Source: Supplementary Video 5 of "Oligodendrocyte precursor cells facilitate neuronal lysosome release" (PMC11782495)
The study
The authors examine physical contacts between processes of oligodendrocyte precursor cells (OPCs) and neuronal cell bodies, and ask whether these contacts have any bearing on neuronal lysosomes. They use mouse brain tissue and primary mouse cultures.

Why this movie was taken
It is one of three live recordings of different culture conditions: neurons alone, neurons in contact with OPCs in co-culture (this movie), and co-cultured neurons without OPC contact. Mouse cortical neurons express hM3D(Gq)-mCherry (white), a receptor that lets CNO activate them; the text says CNO was used in this experiment, but when it was added is not stated for this movie. OPCs carry CellTrace-CFSE dye (green). Alexa647 anti-LAMP1 antibody in the medium (magenta) binds the luminal part of LAMP1, which is exposed when a lysosome fuses with the cell surface. The bright white blobs are not identified. Single panel, 3D rendering of a confocal z-stack; printed clock 0:00:00 to 0:30:08, 57 frames, so about 32 s apart if evenly spaced. Scale bar 3 µm.

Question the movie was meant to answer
Does anti-LAMP1 signal appear at a neuron that has OPC contact, and if so when and where?

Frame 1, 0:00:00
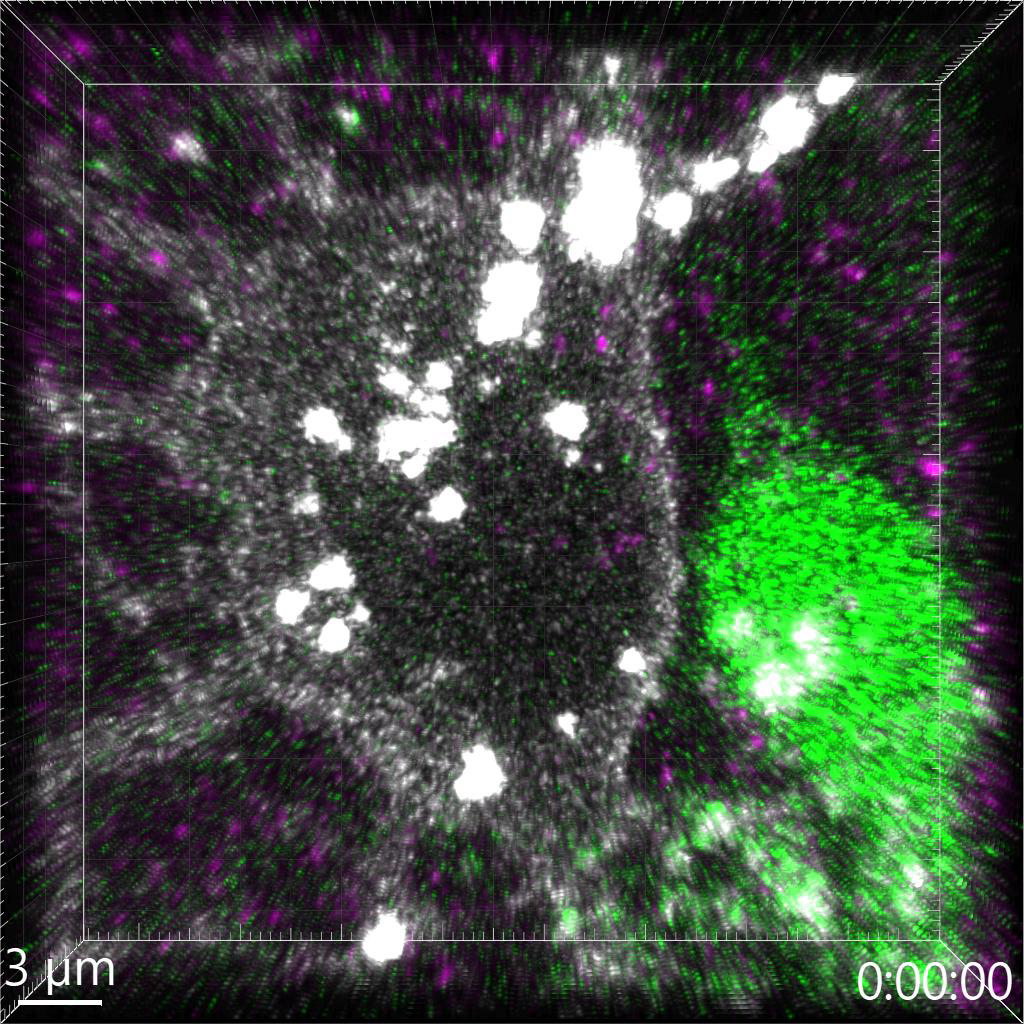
A cortical neuron's cell body lies beside an OPC, and the experiment asks whether the neuron's lysosomes fuse with its surface where the two cells meet. Lysosomes degrade cargo in an acidic lumen, but in many cell types a rise in calcium can drive some of them to fuse with the plasma membrane and release their contents. Fusion exposes the luminal part of LAMP1 to the antibody in the medium, so lasting, localised anti-LAMP1 signal would report exocytosis. hM3D(Gq), when bound by CNO, signals through phospholipase C and can raise calcium; whether CNO is already present here is unknown.

The receptor outlines the soma and the bases of several processes, consistent with its place in the plasma membrane, and the dim central region is probably the nucleus. The intense mCherry clumps around it may be receptor held in endosomes or lysosomes, since mCherry resists acid and proteolysis, but they are unidentified. The CFSE-filled OPC body sits within a micrometre or two of the neuron's flank, and patchier dye extends toward the neuron's base, where contact is plausible but unresolved. Anti-LAMP1 appears only as faint, scattered specks, as common away from the neuron as on it, so no focus of lysosome fusion stands out at the OPC-facing surface yet.

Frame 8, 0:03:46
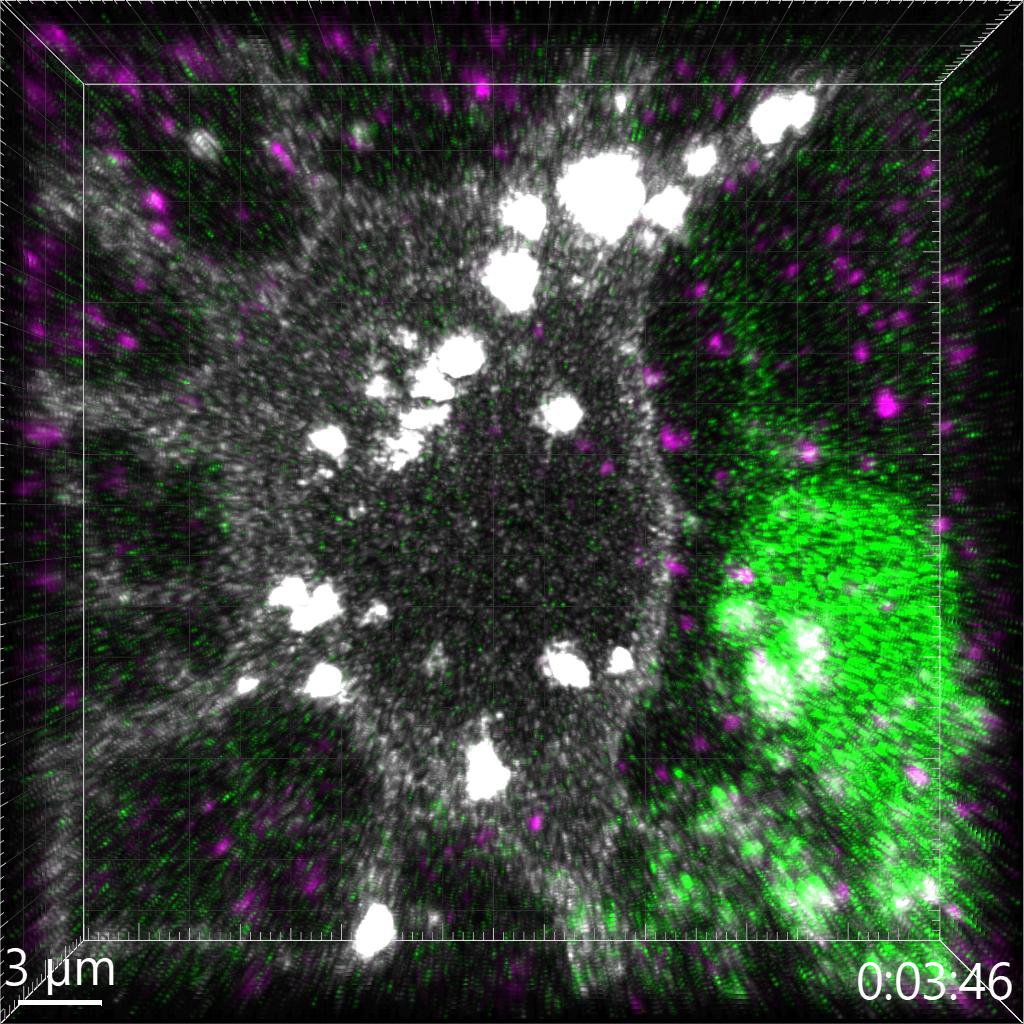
The neuron's OPC-facing flank has begun to collect discrete anti-LAMP1 puncta, an early hint of lysosome exposure there but not yet proof. From 0:00:32 a spot is present in every frame on nearly the same stretch of membrane, beside the OPC's upper shoulder, and from 0:02:09 a second, dimmer one holds to the membrane about 2.5 µm farther up; others come and go along that edge. Luminal LAMP1 left on the surface after fusion could persist this way. However, equally bright puncta well away from the neuron hold their places just as steadily, so adhering antibody aggregates, debris or LAMP1 on OPC membrane remain possible.

Inside the neuron, the mCherry-rich bodies travel independently: one crosses the nuclear region toward the OPC-facing base within a few minutes, while another moves from the large upper cluster to the perinuclear group. This supports motile organelles, probably endolysosomes carried along microtubules, but none visibly turns into an anti-LAMP1 spot. The OPC's thin, faint process alongside the neuron makes contact plausible, though still unresolved.

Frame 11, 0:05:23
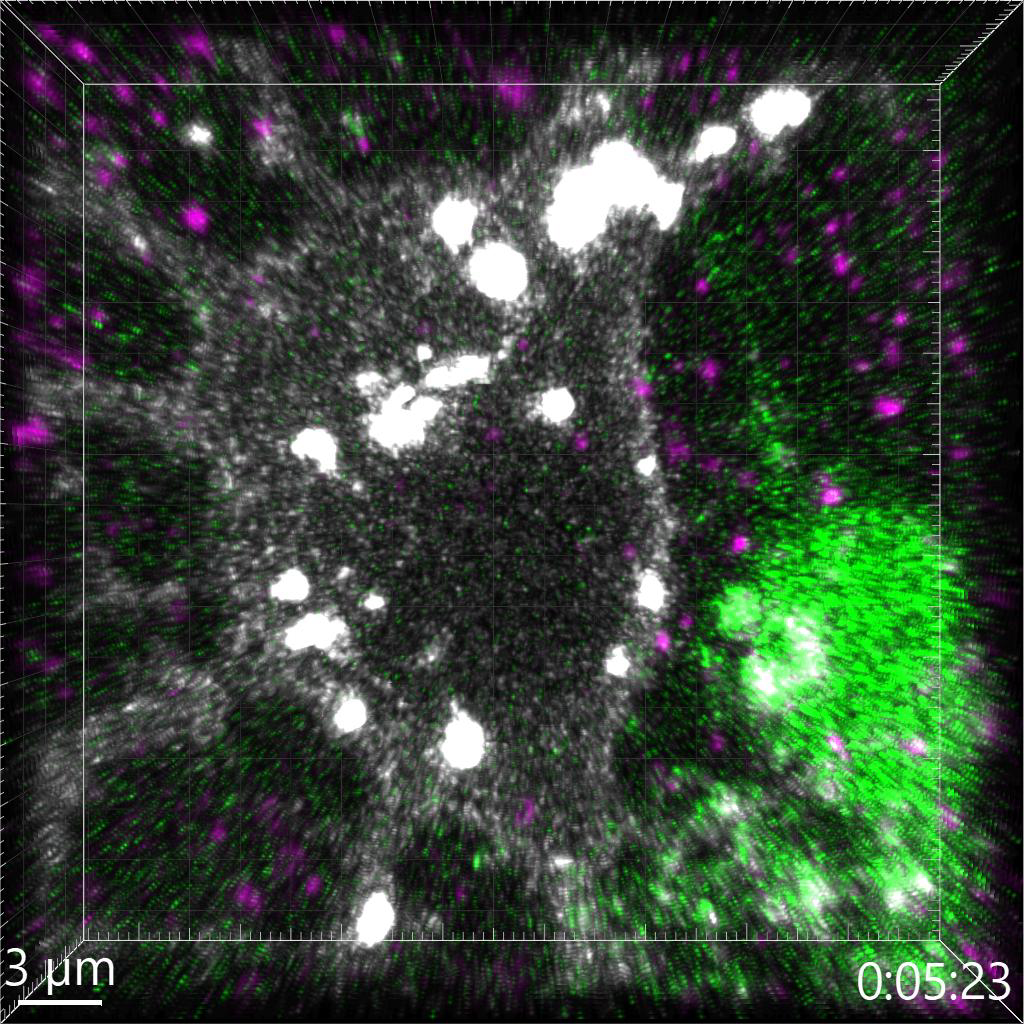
The neuron delivers one of its mCherry-rich organelles to the OPC-facing edge, and an anti-LAMP1 punctum brightens just outside it, the first pairing that looks like a candidate lysosome fusion. A body near the base of the nuclear region probably covers about 3 µm by 0:04:18, then slows and creeps up the flank, as a motor-driven organelle might when it reaches the cortex. A weak anti-LAMP1 signal lies beside it then, is strong at 0:04:51 and lies almost 2 µm below its centre at 0:05:23.

The body stays bright and moves away from the punctum, so it has not visibly emptied or collapsed into the membrane. Partial fusion or fusion of an unseen neighbour is possible, but a dim punctum was already nearby at 0:03:46 and may simply have drifted in; overlap in depth is also possible. Higher up, the mid-flank spot seen from 0:00:32 dims and slips off the membrane, while the one above it stays on the membrane and is now brighter, the longer-lasting candidate for LAMP1 at the surface.

Meanwhile the OPC draws away: the gap between the neuron and its CFSE-dense shoulder, about 1.5 µm until 0:03:14, is roughly 4 to 5 µm by 0:05:23. The OPC's far side stays as bright, so the cell is probably retracting, flattening or shifting in depth rather than merely bleaching, and less of it faces this flank.

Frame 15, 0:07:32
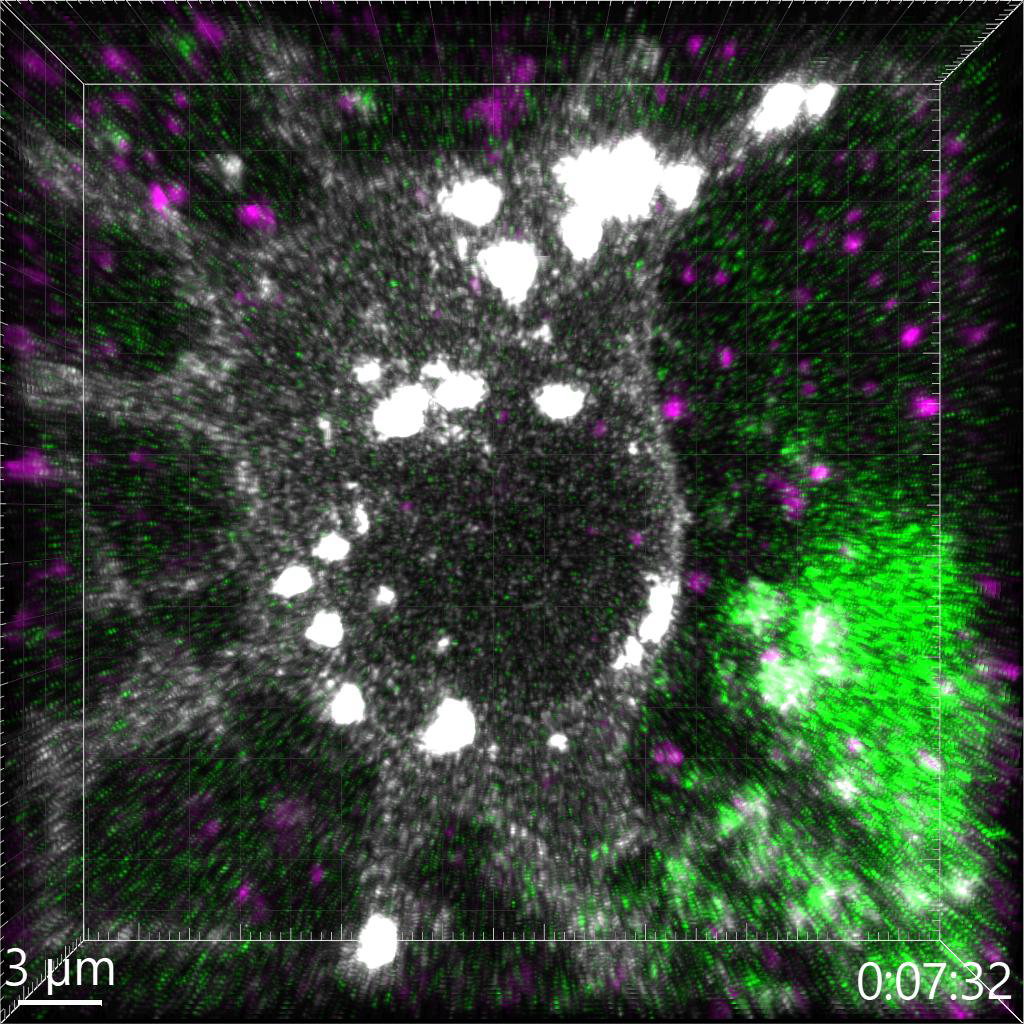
The neuron keeps mCherry-rich organelles at its OPC-facing cortex, but the anti-LAMP1 punctum linked to them at 0:05:23 does not stay. It moves toward the neuron's base and ends about 4 µm away, off the soma edge, while the two flank bodies close up into a curved row, still bright. Cargo is probably being held against the membrane there, by slowed transport or tethering, without visible emptying. That weakens the earlier fusion candidate: the punctum was more likely mobile surface or extracellular material. From 0:06:59 another punctum sits just outside the row, in the gap.

The upper flank keeps the better candidate. The anti-LAMP1 punctum present there since 0:02:09 is visible in every frame, brightens, and stays beside the membrane as LAMP1 held at the surface would. No mCherry body is seen discharging into it. Puncta well away from the neuron brighten and persist in the same way, so antibody collecting on fixed material anywhere in the field would explain it too.

The OPC continues to withdraw its CFSE-dense shoulder, now more than 2 µm lower than at the start and about 6 µm from the neuron at the level where they faced each other most closely higher up; its nearest lobe stays within about 2 µm. Deeper in the soma, perinuclear bodies line up, then regroup, consistent with ongoing endolysosomal traffic.

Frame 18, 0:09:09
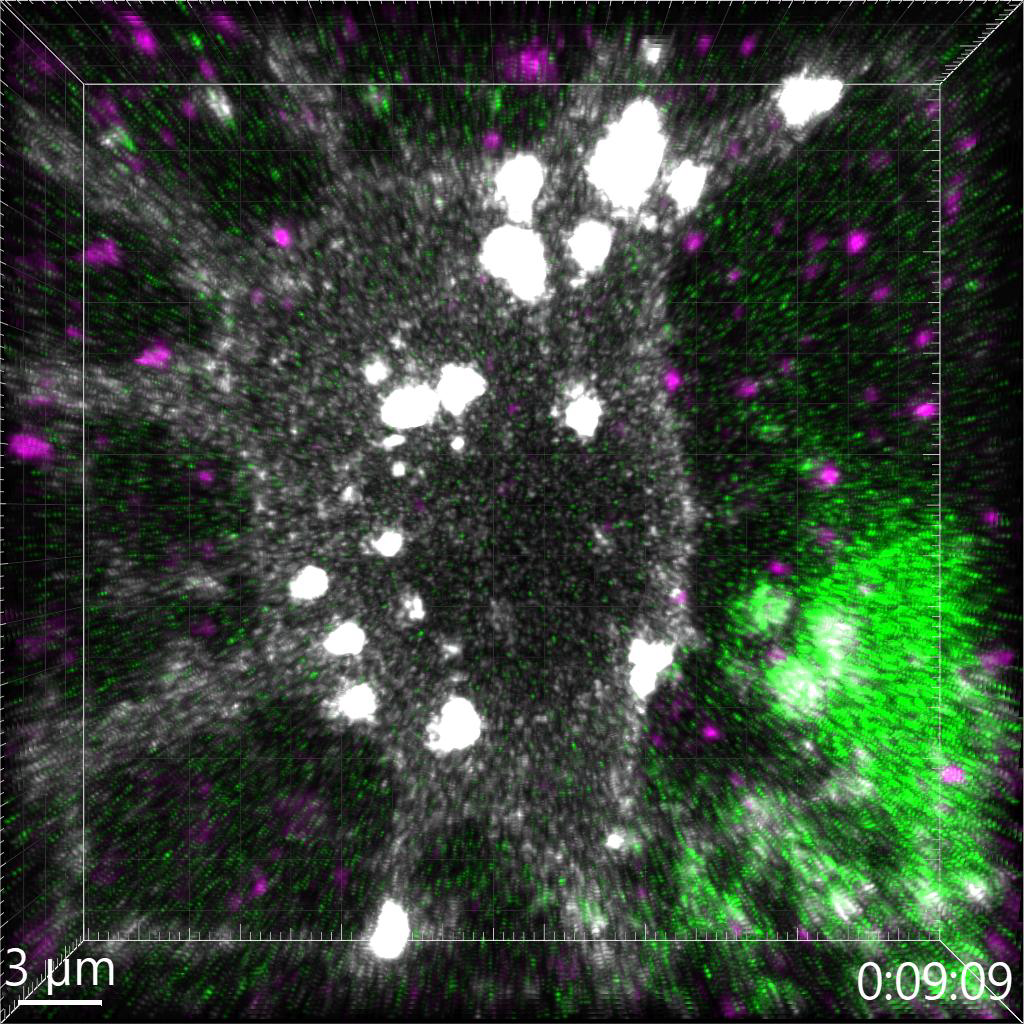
The neuron shuffles its mCherry-rich organelles along the OPC-facing cortex rather than holding them fixed, revising my earlier idea of tethering. The row drops to the base by 0:08:05, a body stands apart higher on the membrane at 0:08:37, and at 0:09:09 that spot is empty and the lower group is larger, so the body probably slid back. The anti-LAMP1 punctum that had been just outside this stretch since 0:06:59 is bright and about 1 µm off at 0:08:05; a weaker one touches the body's margin at 0:08:37 and lies on the vacated membrane at 0:09:09. That looks like release, but the flank bodies together lose no area, and the punctum was probably there first and moved inward.

The upper-flank anti-LAMP1 punctum persists, but it wanders about 2 µm along the edge, briefly overlapping the neuron, then comes partway back. LAMP1 diffusing in the membrane or a loosely attached particle would both fit, so it is not a fixed fusion site. Another punctum, perhaps the one that left the base, lingers between neuron and OPC, perhaps caught on an unresolved process.

Elsewhere, a small body probably travels about 4 µm into the neuron's base, and the upper cluster loosens as its members regroup, consistent with continuing endolysosomal traffic.

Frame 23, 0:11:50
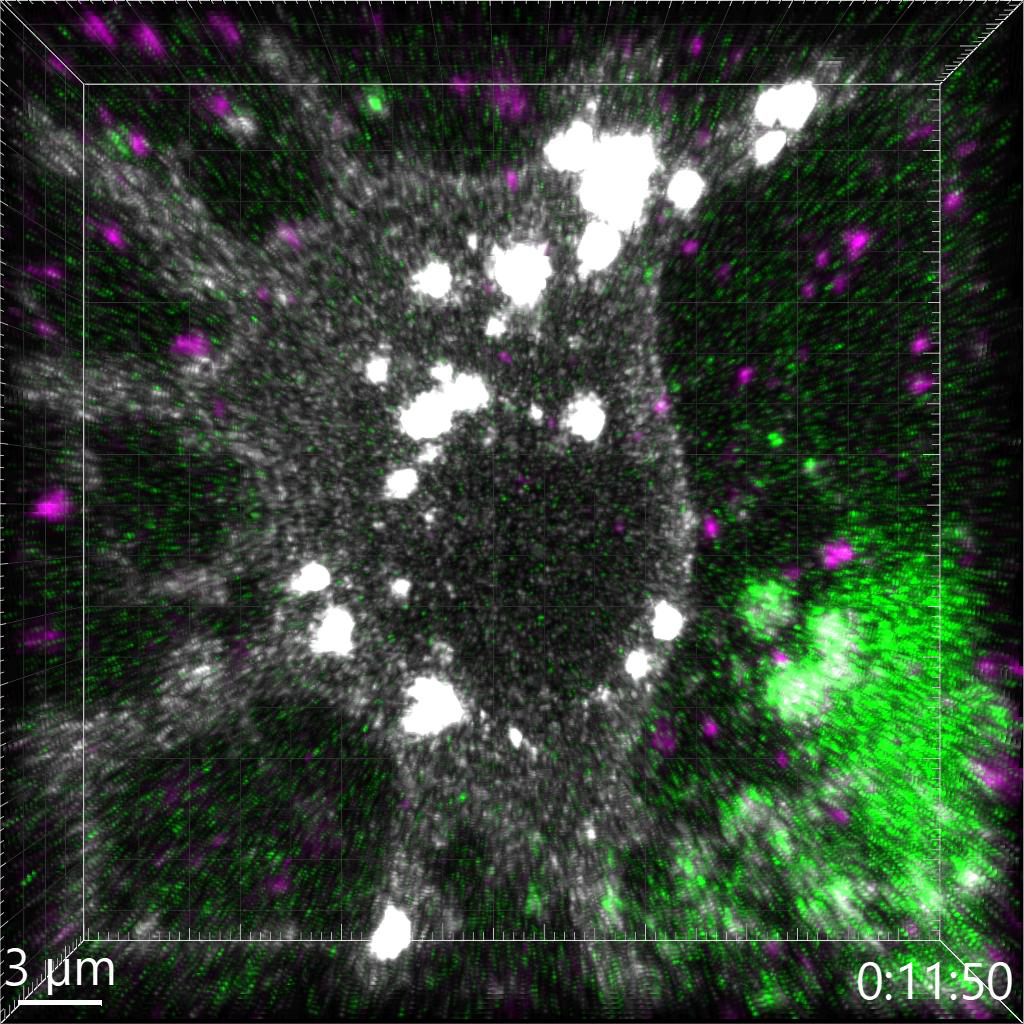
The neuron keeps anti-LAMP1 signal at its OPC-facing edge, still without a visible release event. The upper-flank punctum is present in every frame, sliding only about 1 µm along the membrane and ending directly on it, but it loses about half its brightness while the brightest puncta away from the neuron fade less. This slow drift suits LAMP1 in the plasma membrane, or a particle stuck to it; the dimming could be dispersal, uptake or movement in depth. Lower down, the mCherry-rich bodies separate again; one travels more than 1 µm up the flank and stays bright, so cargo is still shuttling rather than emptying. The weak punctum near that site is lost from the edge by 0:10:46; one just outside the membrane, closer to the OPC's shoulder, may be the same object.

Near the OPC, another punctum moves steadily toward its cell body, nearly 3 µm in under three minutes, perhaps carried on an unresolved OPC process. Proximity alone therefore cannot assign these signals to neuronal lysosomes.

Deeper in the soma, bodies gather into the upper cluster while a smaller one probably leaves the perinuclear group toward it, consistent with ongoing transport.

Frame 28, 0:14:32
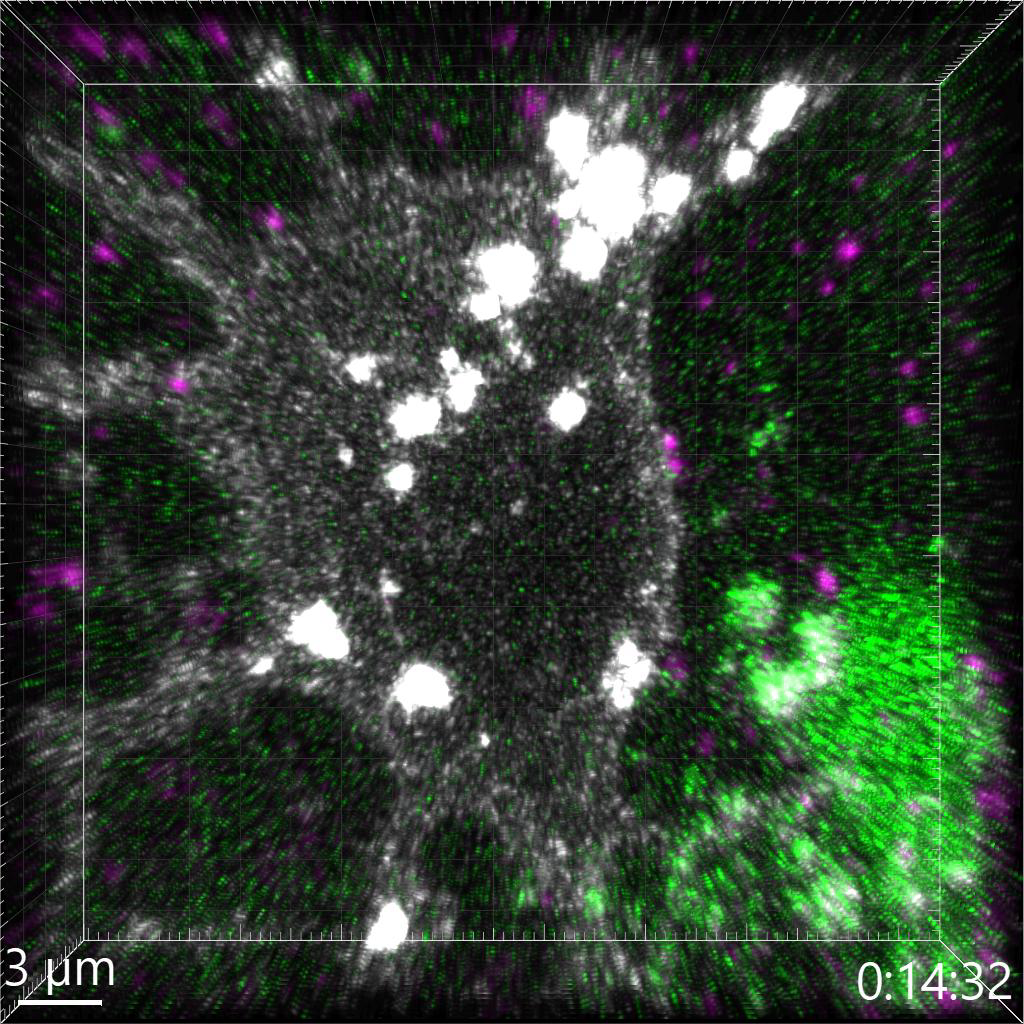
The neuron's OPC-facing membrane now carries two anti-LAMP1 puncta side by side, but they seem to have converged rather than appeared through new fusion. The dimming upper-flank punctum stays on the membrane to 0:13:27, more than eleven minutes in all, while the one near the OPC's shoulder slides up toward it, closing the distance from almost 5 µm to about 3 µm. At 0:13:59 the upper site is empty and a punctum twice as bright sits about 2 µm lower and about 1 µm outside the membrane, and at 0:14:32 the pair is within about 1 µm. The brightness and the jump suggest a different particle has arrived, so the original may simply have been lost; if it is the same object, it was only loosely attached.

Lower on the flank, the mCherry-rich bodies draw together, slide about 2 µm toward the base and end as a cluster of smaller pieces, with a faint anti-LAMP1 punctum just outside. Fission, loosening or partial discharge could explain this, but a similar dim punctum was already nearby.

In the upper process, bodies string out along its axis, as microtubule transport would produce. The punctum approaching the OPC slows at its border.

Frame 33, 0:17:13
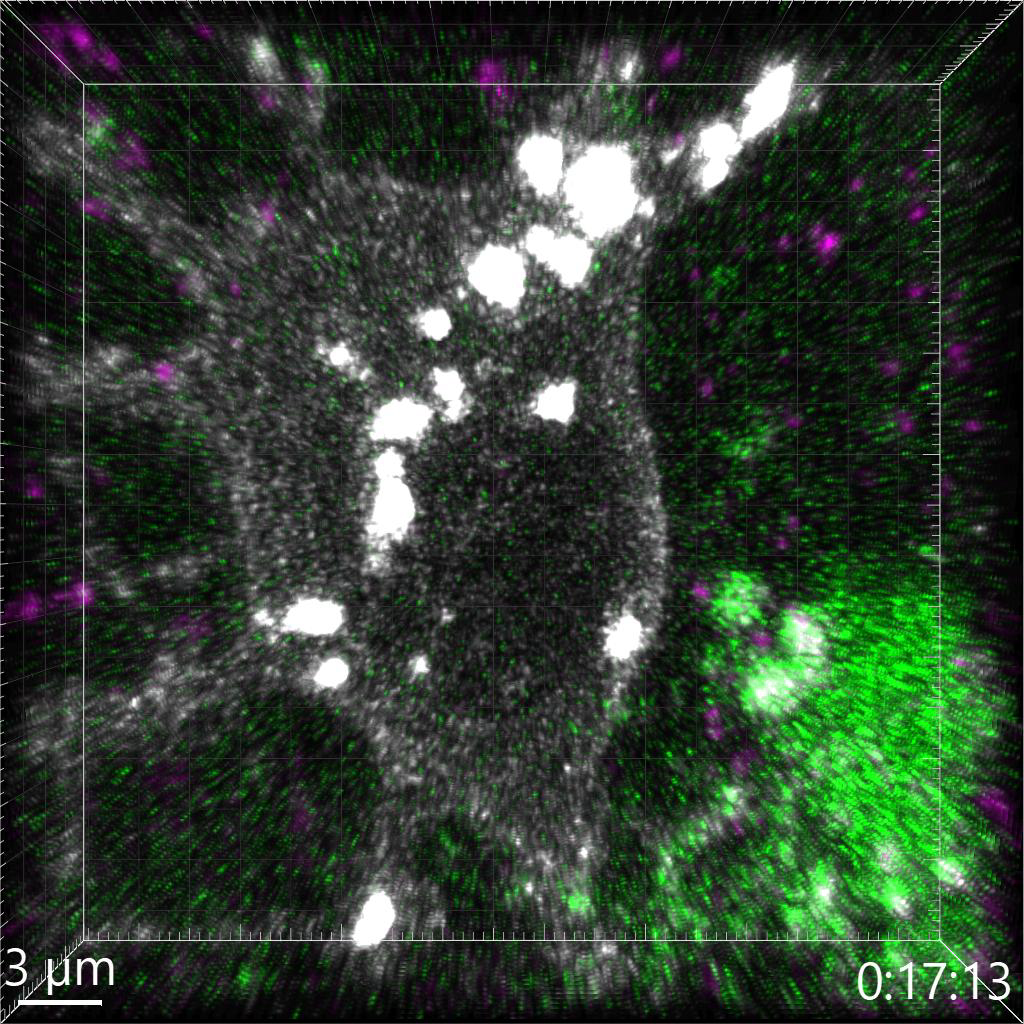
The neuron ends this stretch with its OPC-facing edge largely cleared of anti-LAMP1 signal, while puncta away from the neuron also dim, so the clearing is not specific to this membrane. The paired puncta shift about 2.5 µm toward the base by 0:15:04. At 0:15:36 the pair is gone and one punctum sits beside the flank's mCherry-rich body, staying through 0:16:41 and disappearing by 0:17:13. If this is the same object, it covered about 4 µm in one frame interval, which favours a mobile particle over LAMP1 fixed at a fusion site; a different punctum could have arrived. Its loss could mean uptake, detachment, movement out of depth or bleaching of the antibody.

The flank body's loose pieces compact by 0:15:36 and remain bright, weakening my suggestion of partial discharge at 0:14:32. Another punctum persists between neuron and OPC, while the one at the OPC's border is lost by 0:16:08.

Deeper in the soma, an organelle travels roughly 7 µm along the nuclear edge in about two minutes and joins the perinuclear group, probably by microtubule motors.

